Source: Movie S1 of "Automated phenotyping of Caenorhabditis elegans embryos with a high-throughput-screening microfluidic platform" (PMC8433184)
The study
The authors build a PDMS-on-glass chip with eight parallel lanes, each a chain of 100 small embryo incubators in series. They use it to image C. elegans embryos under different chemical and osmotic conditions, and score development automatically.

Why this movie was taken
It documents the first step of the protocol, embryo loading. Embryos obtained by bleaching gravid adults are suspended in S-medium and drawn by a syringe pump from the media outlet towards the media inlet (625 nL/s in the protocol). The device is passive; the suspension can also carry worm debris from bleaching. The view is greyscale, apparently brightfield, with no fluorescent marker; the strain is not stated. Thin dark lines outline the winding channel of a lane; the column of small notches midway across its turns matches the incubators by spacing. The field of view is not the same at the start and end. Spots outside the channels are not explained. Described as real-time; no clock. Scale bar 0.5 mm.

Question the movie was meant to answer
How do embryos and other material move through the lane during loading, and where, if anywhere, do they stop?

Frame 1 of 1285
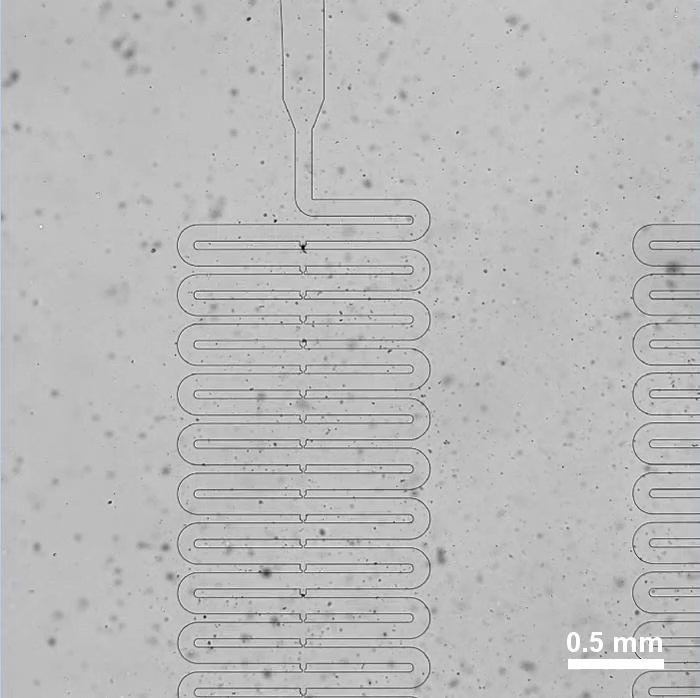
The system is a suspension of C. elegans embryos being loaded into a chain of single-embryo incubators. Each embryo, roughly 50 by 30 µm, sits inside a stiff, chitin-containing eggshell that survives the bleach used to dissolve its mother. An embryo cannot swim, so pump-driven flow must carry it, and its shell should let it lodge against a constriction without being crushed. In other serial hydrodynamic traps, an empty pocket offers a short route between neighbouring channel passes. An occupant plugs that route, sending later arrivals around the longer bend to the next vacancy. This lane's notches, bridging successive turns, suit that design, but the movie must show whether embryos follow it, and whether maternal debris competes for the same sites.

At present the lane looks largely unloaded: most incubators are clear, and I can identify no embryo-sized oval travelling in the channel. Dark material already sits at the first incubator below the wide entry channel, with smaller pieces at the fifth and about the fifteenth. The first is irregular and spiky, probably debris rather than an embryo; the others are too small to identify confidently. Similar specks lie outside the channels, so specks overlapping the lane need not be suspended cargo. One frame cannot establish flow or its direction.

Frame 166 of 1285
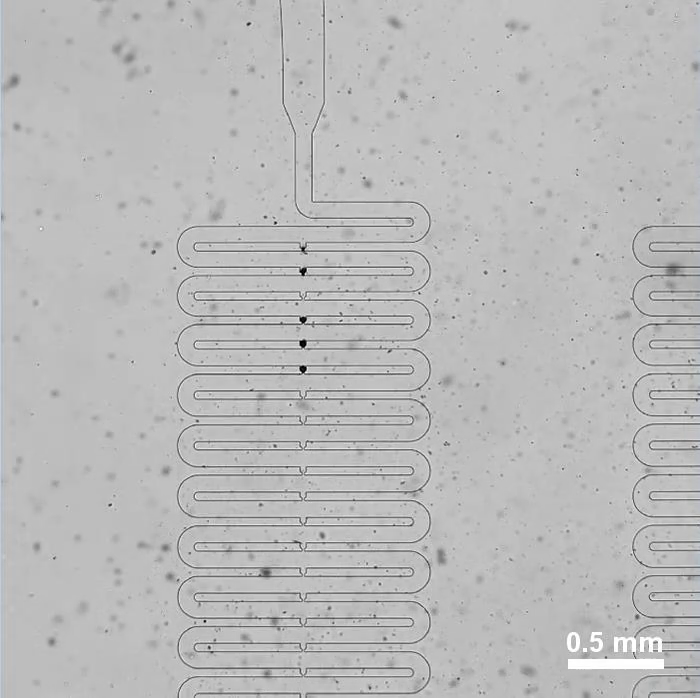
Embryos are now lodging in the incubators: dark, rounded bodies about 40–50 µm across, the right size for embryos, occupy the second, fourth, fifth and sixth sites. The fifth filled first (by frame 46), then the second (by 94), the fourth (by 100) and, after frame 133, the sixth. Each stayed in its pocket once seated, even as the field of view moved, so flow is probably pressing it against the constriction.

Capture was not strictly sequential. The first arrival skipped three pockets that held no embryo, and the third is still empty, which weakens the simple "next vacancy" rule I set out earlier. An embryo probably enters a pocket only if its streamline and orientation carry it close enough; otherwise it follows the longer bend. Clustering near the wide channel suggests entry from there. The only sign of transit is a brief streak about 0.16 mm long in a pass near site 6 (frame 16), probably cargo moving fast enough to blur.

The spiky debris still occupies the first incubator, whereas the speck at the fifteenth had gone early in the interval, so some small material is mobile.

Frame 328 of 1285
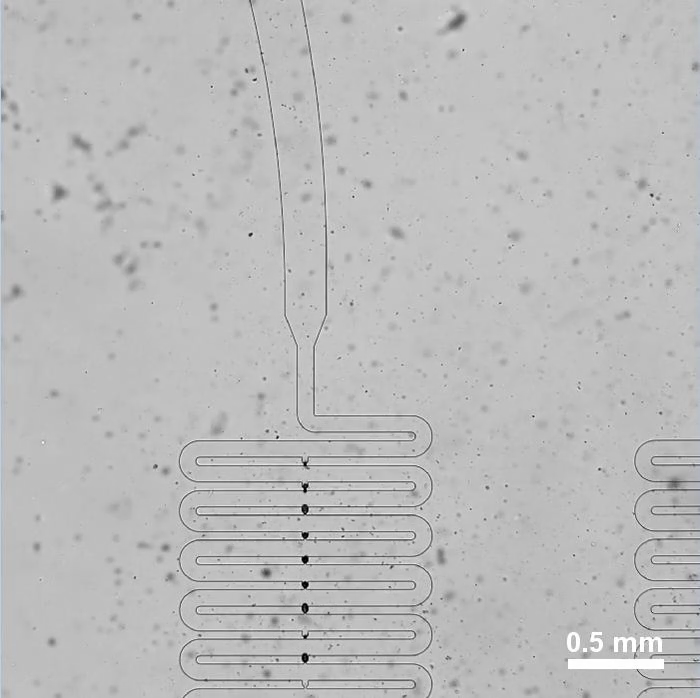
Embryos are now arriving in a burst after a lull in which only small fragments lodged, at sites 9 and 8 (frames 283–286). Sites 7, 11 and 13 filled together by frame 298, just after several blurred streaks appeared in the passes near the entry; site 3 followed by 313 and site 9 by 319. This patchiness probably reflects uneven spacing of embryos in the suspension, though a change in pumping could also produce it.

The newcomers at sites 3, 7 and 9 are clear ovals of embryo size, each with its long axis pointing through the pocket, as expected if flow draws the eggshell in end-on. They are a better match for intact embryos than the wedge-shaped bodies at sites 2, 4, 5 and 6, so I was too confident in calling those embryos. The body at site 2 has slowly sagged into the narrow neck until it looks pinched into two lobes, so it is soft: perhaps a damaged egg or maternal tissue.

Sites 3 and 9 had been skipped yet still captured later, and site 9 did so despite the speck in its neck, so neither a miss nor a small fragment necessarily disables a pocket. If entry is from the wide channel, the occupant of site 9 must have bypassed sites already filled, supporting the bend as a detour.

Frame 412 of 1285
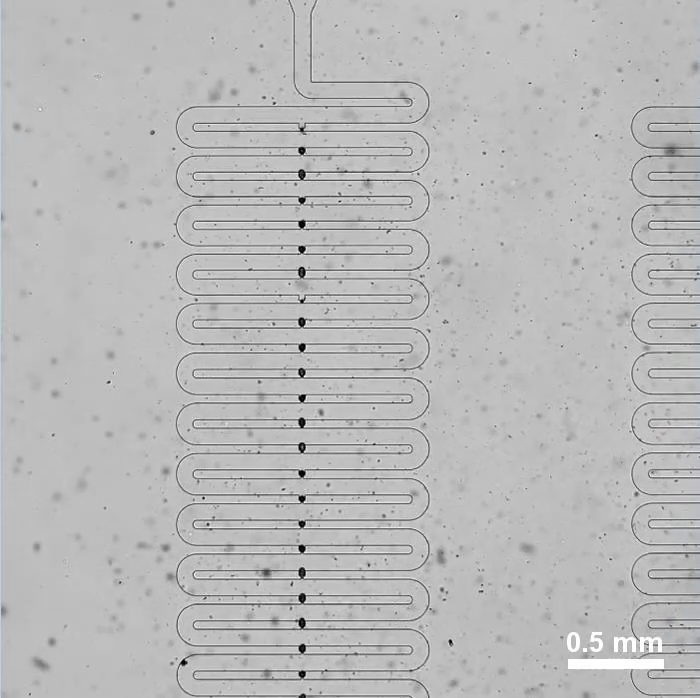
Two processes are reshaping the file: intact-looking embryos lodge and stay, while softer bodies are squeezed through the necks and lost. By frame 340 embryos had reached site 21, and sites 10, 12 and 17 were among the gaps that filled. The body at site 11 stretched into the neck, was gone between frames 343 and 346, and a new occupant had replaced it by 370. A pinched body was then in site 22 at frame 349 but gone by 352, when a similar one appeared at site 26 and was again extruding by 355. These may be one object passing from pocket to pocket, which fits flow away from the wide channel. The two-lobed body at site 2 had also left by frame 388, and a compact one replaced it by 394.

Staying put therefore depends on the body's stiffness as well as on flow. In direct indentation tests, bleaching lowered the eggshell's modulus about 1.3-fold after 2 min and 2.4-fold after 5 min (PMC7196560), so the escapees could be over-bleached eggs, though soft maternal tissue would behave the same way.

Of the 24 sites in view, only 1 and 8 now lack an embryo-sized body, and both hold debris. Embryos reaching deeper sites passed them, suggesting that debris can spoil a pocket. Rounder occupants recur among clear ovals, so some may be intact embryos lying tilted.

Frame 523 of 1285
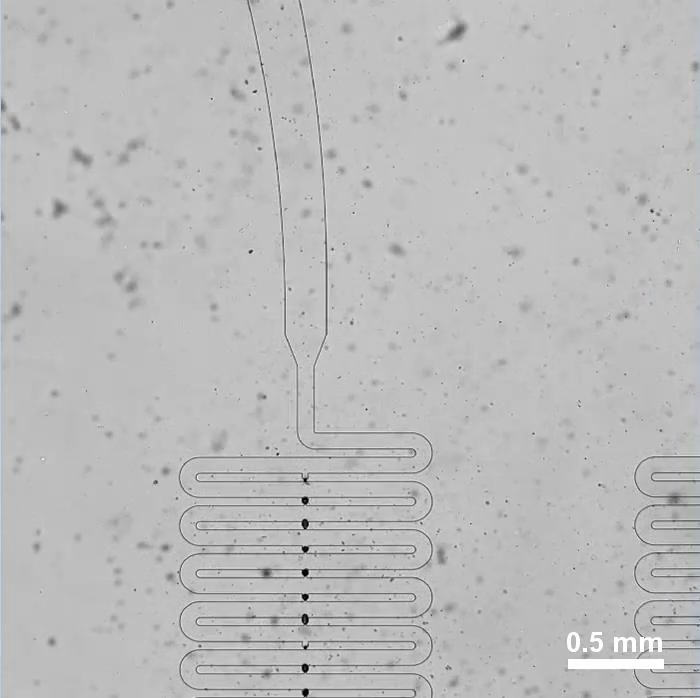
The embryos form a graded file: the incubators nearest the wide channel stay packed, farther sites are patchy, and the deepest stretch seen in this interval, sites 47–54, held no embryo. This density gradient strongly supports entry from the wide channel. It also shows that many embryos pass occupied sites before lodging.

In the patchy zone embryos often occupy every second pocket: of sites 33–54, seven even-numbered but only one odd-numbered held bodies late in the survey. A possible reason is that an embryo hugging one wall meets the next short route on its near side at one turn and its far side at the next, so pockets of one handedness catch more. This refines my streamline idea, but it is a guess.

Smears about 0.2 mm long crossed several passes at frames 424–430, and site 30 filled by frame 430 and site 32 by 433. The smears are probably embryos moving fast enough to blur, which would explain why no body is followed through a bend.

The first ten sites are unchanged, with debris still at 1 and 8, so these seated bodies withstand continued loading. A dark strand hung at the mouth of site 37 (frames 469–496) but had gone by 505, so debris can snag and wash free. Another dark body stays at a bend's outer wall near site 22; if inside the channel, it may be adherent debris.

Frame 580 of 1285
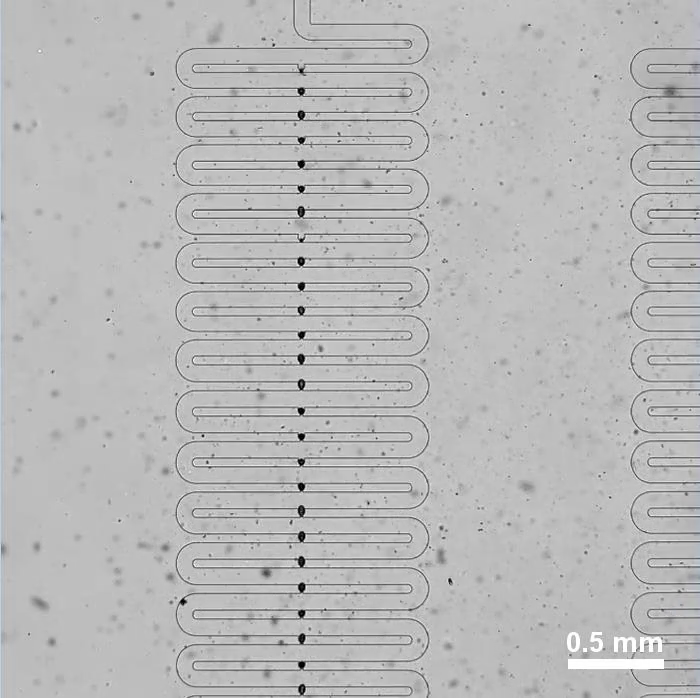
The part of the lane nearest the wide channel is now saturated: embryo-sized bodies occupy 24 of its first 26 incubators, and no seated body visibly leaves in this interval. Later embryos must therefore pass through this stretch to find vacancies deeper in the lane.

One such passage was probably glimpsed: at frame 550 a faint streak nearly 0.3 mm long appeared in the pass between sites 4 and 5, then vanished, leaving both occupants seated. It could be an embryo or debris blurred by speed, but it shows that the long bends stay open and that the traffic does not dislodge these captives.

Sites 1 and 8 remain the only vacancies. At site 8 the pocket's mouth looks clear and a small fragment sits in its narrow neck. The fragment may choke the short route, so that too little flow enters to draw an embryo in, but the pocket could equally have been missed by chance: site 9 took an embryo despite a smaller speck in its neck.

The dark body at the bend between sites 22 and 23 has not moved, so it is probably stuck or outside the flow.

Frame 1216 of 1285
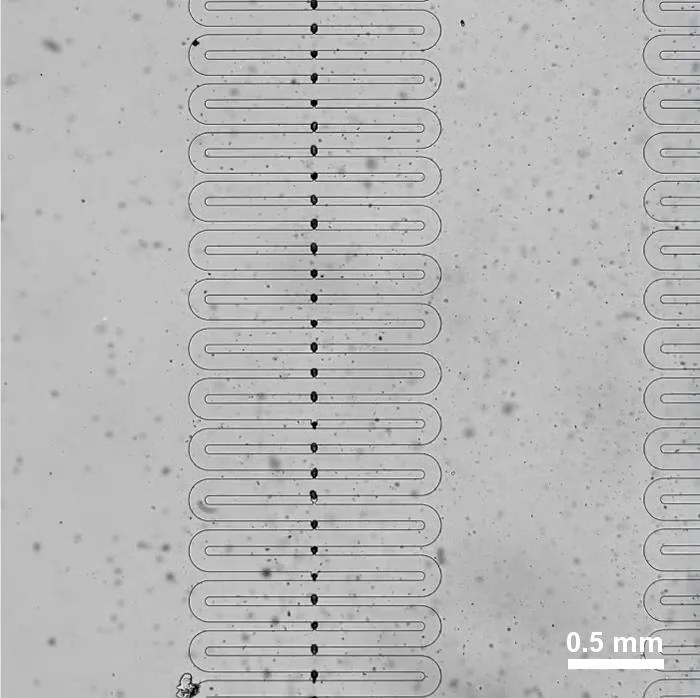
Loading has filled the formerly patchy stretch and pushed the front far down the lane. Nearly every site held a body as far as 56 by frame 610, 72 by 898 and 75 by 1018, as expected if filled pockets send later embryos onward. The front leaks, however: lone embryos sat at sites 67–69 by frame 613, and a body at site 100 by 871, with many nearer pockets clear. Between frames 1060 and 1081 captures ran 77, 83, 91, 86, 76, so even nearby vacancies are often missed. The alternate pockets I noted earlier filled too, so any handedness bias only delayed capture.

The channel itself jammed once. A fragment about 0.1 mm long bridged the pass between sites 2 and 3 from about frame 937, and two embryo-sized bodies stacked against it until the pile cleared between 985 and 988, leaving the occupants of sites 2 and 3 seated.

An embryo had entered site 8 by frame 676, so the fragment in its neck did not disable it. Site 1 gained more debris near frame 1160 but no embryo. Every fully visible site from 21 to 48 now holds a body. Site 41 stayed empty long after its neighbours filled, and its oval lies tilted across the mouth, with the narrow end still clear. Six streaks were in view at once at frame 1177, and a faint arc rounds the bend beside site 41, so traffic continues.

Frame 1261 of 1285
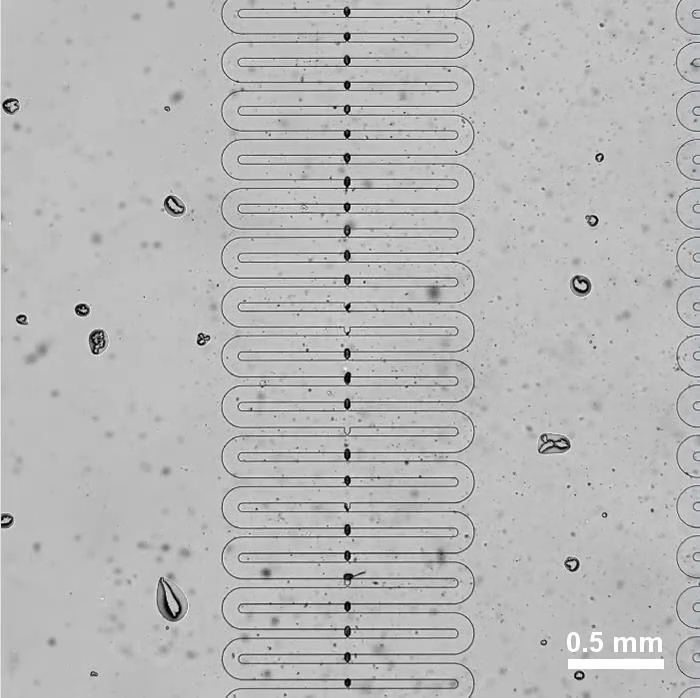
The embryos have now filled most of the far part of the lane too. As the view travelled from about site 48 to site 94, nearly every incubator it passed held a body. Compared with the last visit (frames 1060–1096), sites 78, 81, 82, 88, 89 and 92–94 have gained embryo-sized bodies, the one at 82 in a pocket that had held only a fragment. In the current stretch of 28 incubators, 23 hold embryo-sized ovals; 84 is empty, 80 has a speck in its neck, and 79, 87 and 90 hold irregular debris. None of the gaps formed by an embryo leaving. This fits filling that progresses away from the wide channel, with later arrivals still due to reach these pockets.

Debris has travelled this far as well. At site 90, a dark body with a strand about 90 µm long straddles the pocket's mouth, leaving its narrow end clear. A strand alone lay there at the last visit, so the body is a later arrival or the fragment has shifted. It is probably worm tissue too awkward to seat, so even irregular material can pass nearly 90 turns before snagging. The ring- and teardrop-shaped objects outside the lane stay fixed relative to its walls, so they are not cargo.

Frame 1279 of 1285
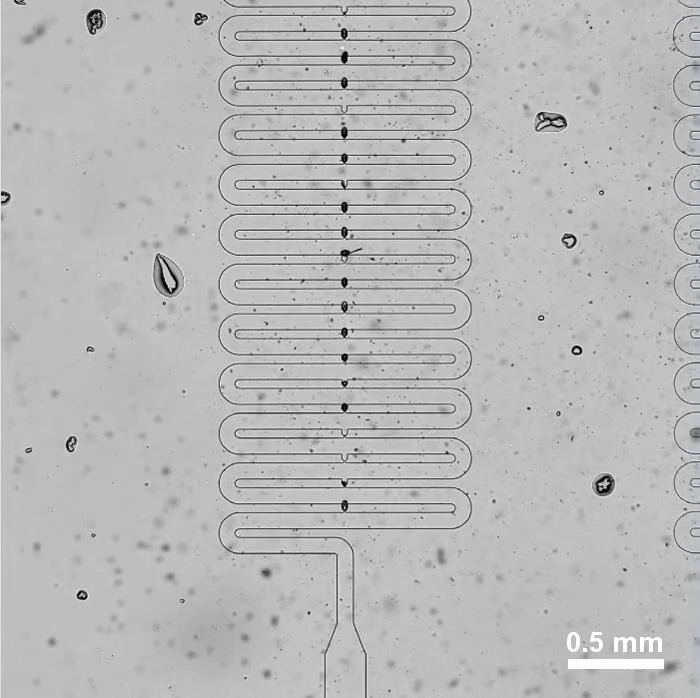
The embryos are filling the last incubators, although the end of the chain is the least completely loaded part of the lane in this late survey. Of the final six sites, only 96 and 100 hold embryo-sized bodies; 97 and 98 have at most specks, while 95 and 99 hold only small pieces. Site 96 was clear at the previous visit (frame 1069), so it caught its occupant since then. Occupied neighbours just upstream fit the gradient of filling away from the entry.

The final site tells a different story. Its pocket was already occupied when first seen at frame 871, while almost all sites from 73 to 99 were clear. That early body must have missed many vacancies before lodging, so reaching the far end does not require the upstream pockets to be full.

Past site 100 the channel widens, and no embryo-sized body is visible there now. This exit should lead to the pump side, so an embryo that misses every pocket would probably be lost, but none is seen leaving.

No capture or release occurred in the overlapping stretch, including at the snagged strand at site 90.

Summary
C. elegans embryos, which cannot swim here, are carried by pumped medium through a chain of 100 incubators, where their eggshells probably let them lodge at constrictions. With no clock, I give times as frames. At frame 1 the lane held only debris and specks. By frame 166 four bodies had seated, in the order 5, 2, 4, 6; later arrivals came in bursts (sites 7, 11 and 13 by 298). Bypassed sites filled later. The nearly continuous file reached about site 29 by frame 424, 56 by 610, 72 by 898 and 75 by 1018, and the final survey (frames 1216–1279) found few gaps before site 95. Filling thus advanced away from the entry channel, probably because occupied pockets divert later embryos around the bend. The front was leaky: a body sat at site 100 by frame 871, while most of sites 73–99 were clear. Most seated bodies stayed, but soft ones at sites 2, 11 and 22 were squeezed into the neck and lost (frames 343–388), and sites 2, 11 and 22 refilled.

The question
The movie answers this well for stopping places and partly for movement. Embryos stop in the notches, mostly as end-on ovals, filling from the entry onward but often skipping vacancies (captures at frames 1060–1081 ran 77, 83, 91, 86, 76). Debris stops there too: at site 1 from the start, at site 90, and briefly at site 37. Once, bodies stopped in the channel: at frames 937–985 a fragment bridged the pass between sites 2 and 3, and two embryo-sized bodies stacked against it until the pile cleared. Moving cargo appears only as streaks about 0.15–0.3 mm long (frames 295, 427, 550, 1177), so no embryo can be followed through a bend. The exit came into view only occasionally, so escapes cannot be excluded.

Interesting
First, some bodies deform and pass through the necks, whereas clear ovals stay. Bleaching softens the eggshell, about 2.4-fold after 5 min (PMC7196560), so escapees may be over-bleached eggs, though soft maternal tissue is an alternative. Confidence is high in the escapes, low in their cause. Comparing escape rates across bleaching times, with FM4-64 permeability and hatching scores, would separate these.

Second, far pockets can fill before near ones, and in the patchy zone near frame 490 even-numbered pockets held seven of eight bodies among sites 33–54. Wall-hugging embryos could miss pockets of one handedness. Confidence is moderate in the bias, low in its cause. High-speed imaging of lateral position at each turn would test it.

Third, debris does not reliably disable a pocket: sites 8, 9, 31, 82 and 85 took embryo-sized bodies after holding fragments, while sites 1, 66, 80 and 87 did not. Residual debris could still alter medium exchange and so the chemical dose an embryo receives; confidence in any such effect is low. Washing in a fluorescent tracer and comparing exchange and phenotypes at clean and fouled sites would test it.

